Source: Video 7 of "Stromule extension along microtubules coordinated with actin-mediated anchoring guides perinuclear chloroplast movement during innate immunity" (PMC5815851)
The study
The authors use live confocal microscopy of epidermal pavement cells in Nicotiana benthamiana leaves to examine how stromules, thin stroma-filled tubules that extend from chloroplasts and can lengthen, shorten, branch and bend, relate to microtubules and actin filaments.

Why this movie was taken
It belongs to the part on actin. Plants carry the transgene NRIP1-Cerulean, which marks chloroplast bodies and their stromules (cyan); Lifeact-TagRFP, expressed transiently, labels actin filaments (magenta). No inhibitor or immune trigger is mentioned for this movie. It is a single merged panel. The caption gives 37 images, one every 18 s, played at 12 frames/s; the printed clock runs from 0 to 9 min 30 s in the usable frames, which does not fit an exact 18 s step. Scale bar 20 µm. The caption mentions arrows added by the authors; none is visible in the first or last usable frame.

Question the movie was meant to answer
How do stromules change in length, shape and position over time, and what relation, if any, do these changes have to the actin filaments?

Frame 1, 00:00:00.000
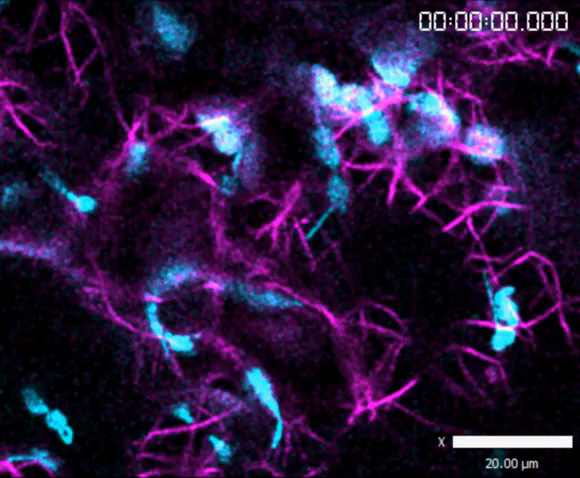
Leaf pavement cells hold their few chloroplasts in a thin layer of cytoplasm pressed between the wall and a large vacuole, and actin runs through this layer. NRIP1-Cerulean marks the chloroplast bodies and their stromules, tubes of envelope membrane filled with stroma. Lifeact-TagRFP marks actin, which in plant cells carries myosin-driven organelle traffic and can also anchor organelles. Earlier work suggests that stromules extend along microtubules, while actin contacts may hold them or move the chloroplast. The movie tests whether actin tracks, pulls or tethers stromules as they change.

With no immune trigger mentioned, several chloroplasts already bear stromules. One below the upper chloroplast cluster extends a straight, thin tube about 7 µm long, whose tip lies close to a fine actin filament but does not follow its direction. A chloroplast in the lower part of the field tapers into a curved tail, and one near the right edge has a faint, thin extension beside a filament. Actin forms both thick bundles and fine branching strands, some crossing chloroplast bodies and many clustered around the upper group. This closeness could mean attachment, or just crowding in a thin cytoplasm; one frame cannot separate them. Whether stromule tips stay with particular filaments as they move will be more telling.

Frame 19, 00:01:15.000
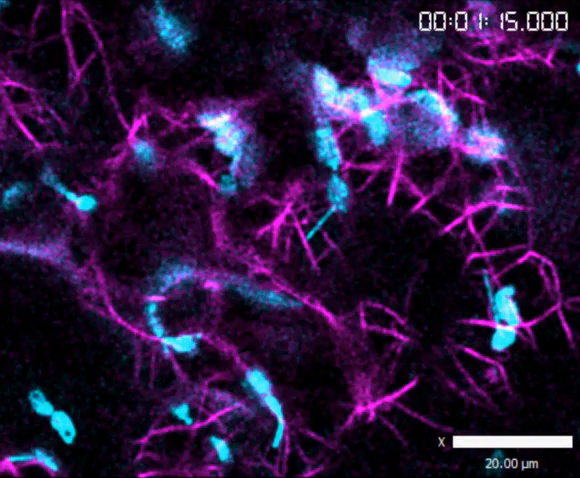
The actin network remodels over these 75 seconds while most stromules hold their shape, so stromule length does not simply follow every rearrangement of nearby filaments. The straight stromule below the upper cluster keeps its length, about 6.5 µm, and its angle, and its tip stays within about 1 µm of the same fine filament even as the branched actin next to it shifts. That persistence fits a tip held in place, perhaps by actin, but neither tip nor filament has moved enough to test a tether. Microtubules, unlabelled here, could also be supporting the tube.

The stromule on the right-hand chloroplast persists, lying along a thin filament rather than across it, and so does the curved tail on the lower one. Around the star-shaped actin focus, thin strands change their reach and angle, probably through filament turnover, bundling and sliding; one of them now crosses the middle of the straight stromule faintly. In the lower left, a two-lobed chloroplast hardly moves, while its upper lobe brightens from a dim patch. The chloroplasts of the straight stromule brighten too, so the focal plane is probably creeping through the cytoplasm rather than the plastid being carried along.

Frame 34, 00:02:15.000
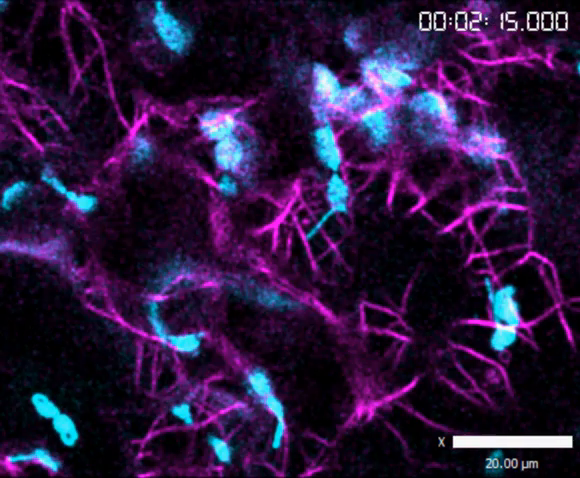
The straight stromule stays stable for another minute while actin keeps reorganising around it, which strengthens the case for a supported or anchored tube. Its length and angle barely change, and its tip remains against the same fine filament. That filament also holds its place, so this contact still cannot show whether actin tethers the tip. The strand that crosses the middle of the shaft becomes stronger and more continuous, forming a small lattice with cross-strands, yet the tube neither bends nor extends. The chloroplast brightens at the same time, so part of this strengthening may be focus. Either way, a clear actin crossing is not enough to reshape the tube here.

Elsewhere, the right-hand chloroplast's thin stromule begins to shorten: its tip is steady until about 1:30 and then slips back by about 1 µm along the filament beside it. A slight focus change could shorten it too, but the gradual backward movement favours retraction. The lower curved tail persists. Left of the upper cluster, an elongated plastid group resolves into two rounder lobes as an actin bundle above it becomes clearer; actin may be repositioning these plastids, but tilt or focus is equally plausible.

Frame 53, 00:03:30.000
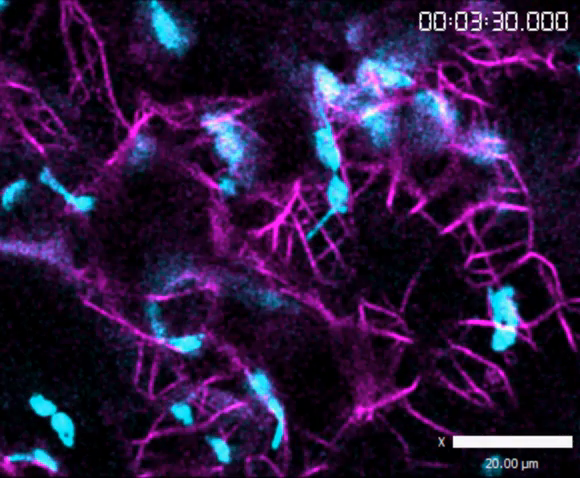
The right-hand chloroplast withdraws its thin stromule, while the straight stromule below the upper cluster stays extended, so neighbouring plastids control their tubules separately. The right-hand tube slides back steadily until, by 3:00, it no longer projects beyond the chloroplast; only a short spur along the flank is left at 3:30. Its tip has travelled about 2.5 µm since 1:30, at roughly 1.6 µm per minute, along a filament lying parallel to it. Such a smooth, progressive shortening is easier to explain by retraction than by the tube slipping out of focus. The parallel filament remains, so it did not keep the tube extended. The thick actin strand crossing that chloroplast's body also stays put, so actin contact with the body is not enough to keep a stromule out. Short cross-strands now meet the parallel filament just beyond the spur; whether they helped release the tube or merely filled the space is unknown.

Around the straight stromule, cross-strands sharpen into a ladder-like lattice, yet its tip keeps its place on the same filament. Such lasting contact fits anchoring, without proving it.

The plastid group left of the upper cluster looks elongated again, so its earlier two-lobed appearance was probably tilt or focus rather than directed repositioning by actin.

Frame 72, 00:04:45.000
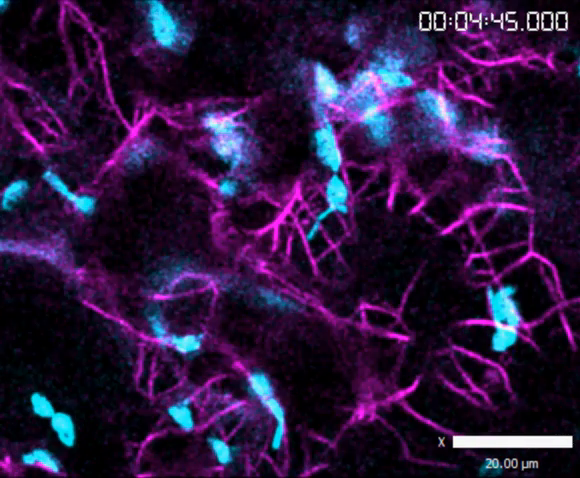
The straight stromule below the upper cluster finally changes shape: its shaft kinks while its tip stays at nearly the same place on the fine filament. The tube remains straight until about 4:15, then bends within about 15 s and is still bent at 4:45. The bend lies about where a lattice strand from the star-shaped actin focus crosses the shaft. A flexible tube held at its base and tip, then pushed or pulled in between, would bend this way, so actin probably acts as a second contact point. Slack, cytoplasmic flow or an unseen microtubule could also cause it. The strand itself hardly moves, so a direct pull is not shown.

In the lower left corner, a chloroplast loses most of its thin extension and becomes more compact, probably by retraction, although tilt could contribute. The right-hand chloroplast does not regrow its lost tube, making a brief focus slip less likely there. The lower curved tail persists.

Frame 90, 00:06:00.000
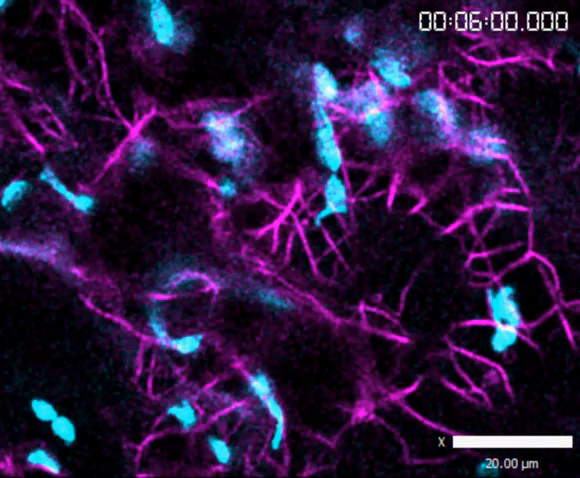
The straight stromule below the upper cluster abruptly retracts. It is still long and kinked at 5:00, but by 5:15 it has lost about 2.3 µm, roughly a third of its length, a speed of at least 9 µm per minute. It then stays short through 6:00, with its new tip, slightly hooked, near the former kink where a lattice strand crosses. The stepwise loss suggests that the distal end let go and the tube recoiled or was drawn back until a second contact held it, possibly actin at that crossing. A microtubule or a contact with the endoplasmic reticulum, both unlabelled, could equally set the stopping point: in Arabidopsis, stromules snap back when such a contact breaks, and local contacts bend them into hooks (PMC10726010).

The fine filament beside the old tip remains in place, so the stromule left it without the filament collapsing. If that contact was an anchor, the attachment failed rather than the filament. A lattice cross-strand near the old tip fades only after the retraction, so its loss is unlikely to be the trigger.

The chloroplast above already had a faint thread running from its upper end toward its neighbour beside an actin strand; by 6:00 this thread is much brighter and a second appears next to it. Focus probably contributes. The lower curved tail persists, and the right-hand stromule has not regrown.

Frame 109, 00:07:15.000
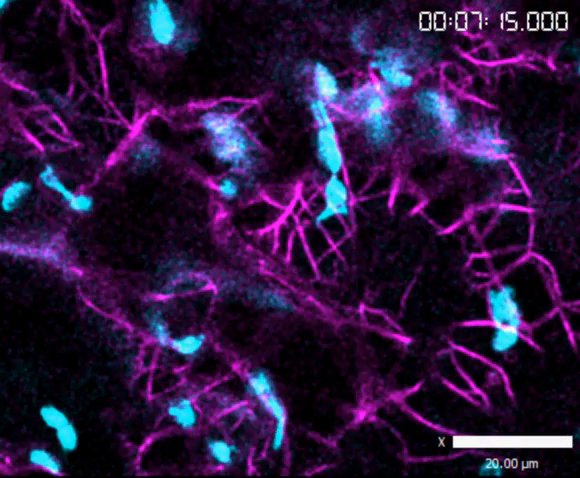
The shortened stromule below the upper cluster neither regrows nor disappears over these 75 seconds, so its abrupt retraction has given way to a stable short state. Its base broadens and its small hook fades into a taper, but the tip stays near the same lattice strand. This continued position fits the suggested second actin contact, though resistance within the envelope, an unseen microtubule or a contact with the endoplasmic reticulum could hold it equally well. The lattice persists and its cross-strands sharpen again near the former tip, yet the tube does not re-extend: nearby actin alone is not enough to trigger regrowth here.

The extension of the chloroplast above is clear by 6:30 as two nearly parallel threads reaching its neighbour. Since one of them was faintly there minutes earlier, much of this change may be the threads coming into focus rather than new growth. An actin strand runs along the flank, but whether it pulls is unknown.

In the lower left, the two-lobed chloroplast moves about 1–2 µm and turns steeper, again with little labelled actin beside it. The right-hand chloroplast remains without its tube, and the lower curved tail persists.

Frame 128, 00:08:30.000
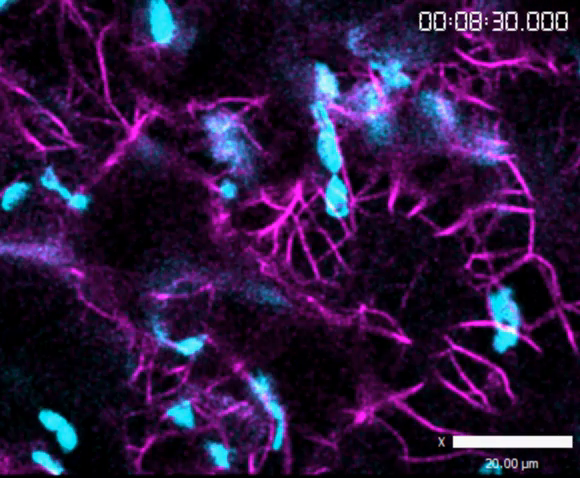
The stromule below the upper cluster now retracts completely, so its short state was a pause of about two minutes rather than a lasting endpoint. The remaining taper still reaches the lattice strand at 7:30. By 7:45 it has drawn in by about 2 µm to a small corner on the chloroplast, and by 8:00 the outline is rounded. A slit poor in stromal marker, lying between the tube's base and a side corner, becomes a round hole as the outline closes around it; returning stroma may have enclosed a bit of cytoplasm, or the hole may be an inclusion such as starch. Two fast losses separated by a pause fit successive release from two holding points, with envelope tension probably drawing membrane and stroma back each time.

Most of the lattice stays in place, but the strand at the stopping point changes: still straight at 7:45, its upper part bows away from the chloroplast by about 0.5–0.8 µm by 8:15. A strand relaxing after the tube let go would do this, although ordinary filament rearrangement could too. The change follows the collapse, so it is not the visible trigger, and loss of an unseen microtubule or endoplasmic reticulum contact remains possible.

The chloroplast body barely shifts as the tube disappears, suggesting it is held independently. The chloroplast above keeps its two threads, and the lower curved tail persists, so this retraction is again local to one plastid.

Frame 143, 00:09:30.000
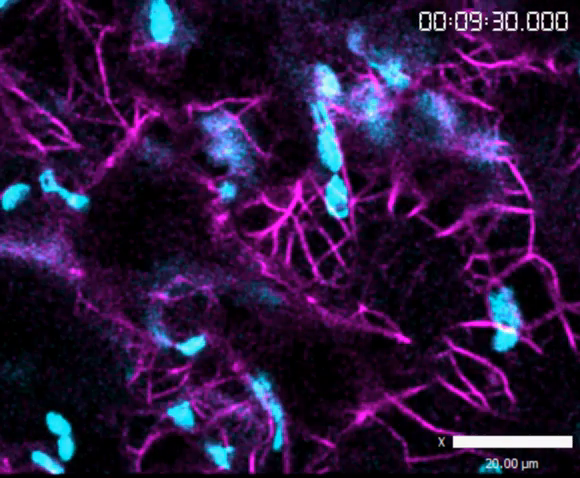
The plastid below the upper cluster stays rounded and grows no new stromule in the final minute, so its complete retraction lasts to the end of the recording. The hole in its stromal signal persists near the former base of the tube, so it is a lasting feature rather than a flicker. The actin lattice where the tube once ended is still largely in place, and the bowed strand is back near its earlier line by 9:30, which again shows that available filaments are not sufficient for extension. This fits loss of a membrane contact rather than loss of the network, although unlabelled microtubules or endoplasmic reticulum remain alternatives.

The chloroplast above keeps its two nearly parallel threads reaching its neighbour. They could be two stromules, a branched one, or the edges of a flattened sheet. The actin strand along its flank persists without visibly pulling it. On the dumbbell-shaped plastid near the left edge, the upper end opens into a clear ring.

In the lower left, the two-lobed chloroplast turns steeper, mostly after 8:45, and its waist becomes clearer. Rotation could expose that waist, so division is not shown. The lower curved tail stays in place, and the right-hand chloroplast remains without its tube. Overall, contact with actin is compatible with holding stromules, but does not dictate their length.

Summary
In these leaf pavement cells, chloroplasts sit in a thin cytoplasmic layer threaded with actin. Each chloroplast can draw its envelope and stroma out into a stromule, whose length probably reflects a balance between envelope tension and outside contacts. The stromule below the upper cluster stayed about 6.5 µm long for over four minutes, its tip beside one fine actin filament while neighbouring strands remodelled. It kinked at about 4:15–4:30 where a lattice strand crosses it, lost about 2.3 µm between 5:00 and 5:15, and paused near that strand. It collapsed between 7:30 and 7:45, leaving a round chloroplast with a marker-poor hole by 8:00. This stepwise loss suggests successive release from two holding points. The right-hand chloroplast behaved differently: its tube slid back smoothly, about 2.5 µm from 1:30 to 3:00, along a parallel filament. A lower-left chloroplast lost its extension at about 3:30–4:00, while the lower curved tail lasted throughout. The chloroplast above the main one bore a faint thread toward its neighbour from about 2:00 and two clear threads by 6:30, partly because focus drifted. Each plastid thus changed on its own schedule within a partly stable actin network.

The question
The movie answers partly. It clearly shows stromules holding, bending and shortening: the main one is straight at 0:00 and 2:15, kinked at 4:45, short at 7:15 and absent at 9:30. Its tip rested beside a fine filament, and its kink and later stopping point lay near a crossing strand, which bowed away just after the final release. This supports actin as a possible anchor. The main tube lay across nearby filaments, retracted while the lattice largely persisted, and did not regrow among available strands; the right-hand tube lay along a filament and still retracted. Actin proximity therefore does not set length. Attachment, pulling and actin dependence remain untested, because microtubules and endoplasmic reticulum are unlabelled and no inhibitor was used. In Arabidopsis, breaking a contact with the endoplasmic reticulum also makes stromules retract quickly (PMC10726010).

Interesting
1. Two plastids end with a hole in their stroma: the dumbbell-shaped one near the left edge, with a ring-like end by about 9:00, and the retracted one, where a slit beside the tube's base rounded up at 8:00. Stroma may surround a marker-free inclusion such as starch, or the plastid may cup cytoplasm. The holes are clear but their nature is not. Z-stacks with envelope and cytosol markers would distinguish these.

2. Two parallel threads link the chloroplast above the retracting one to its upper neighbour (6:30–9:30). They could be paired stromules, a branch or a sheet's edges, and may hold plastids together. Contact is moderately likely; stromal exchange is unknown. Photobleaching one plastid and super-resolution imaging would test it.

3. Retraction took two forms: jumps of about 2 µm within 15 s, separated by a pause of about two minutes, and a smooth slide at about 1.6 µm per minute. Jumps fit sudden release of a contact; the slide may reflect slow loss of support. The main chloroplast body barely moved, so it may be anchored separately from its stromule; I am moderately confident, from one example. Laser-cutting the tip filament or flanking actin, with microtubules and endoplasmic reticulum also labelled, could separate these attachments.

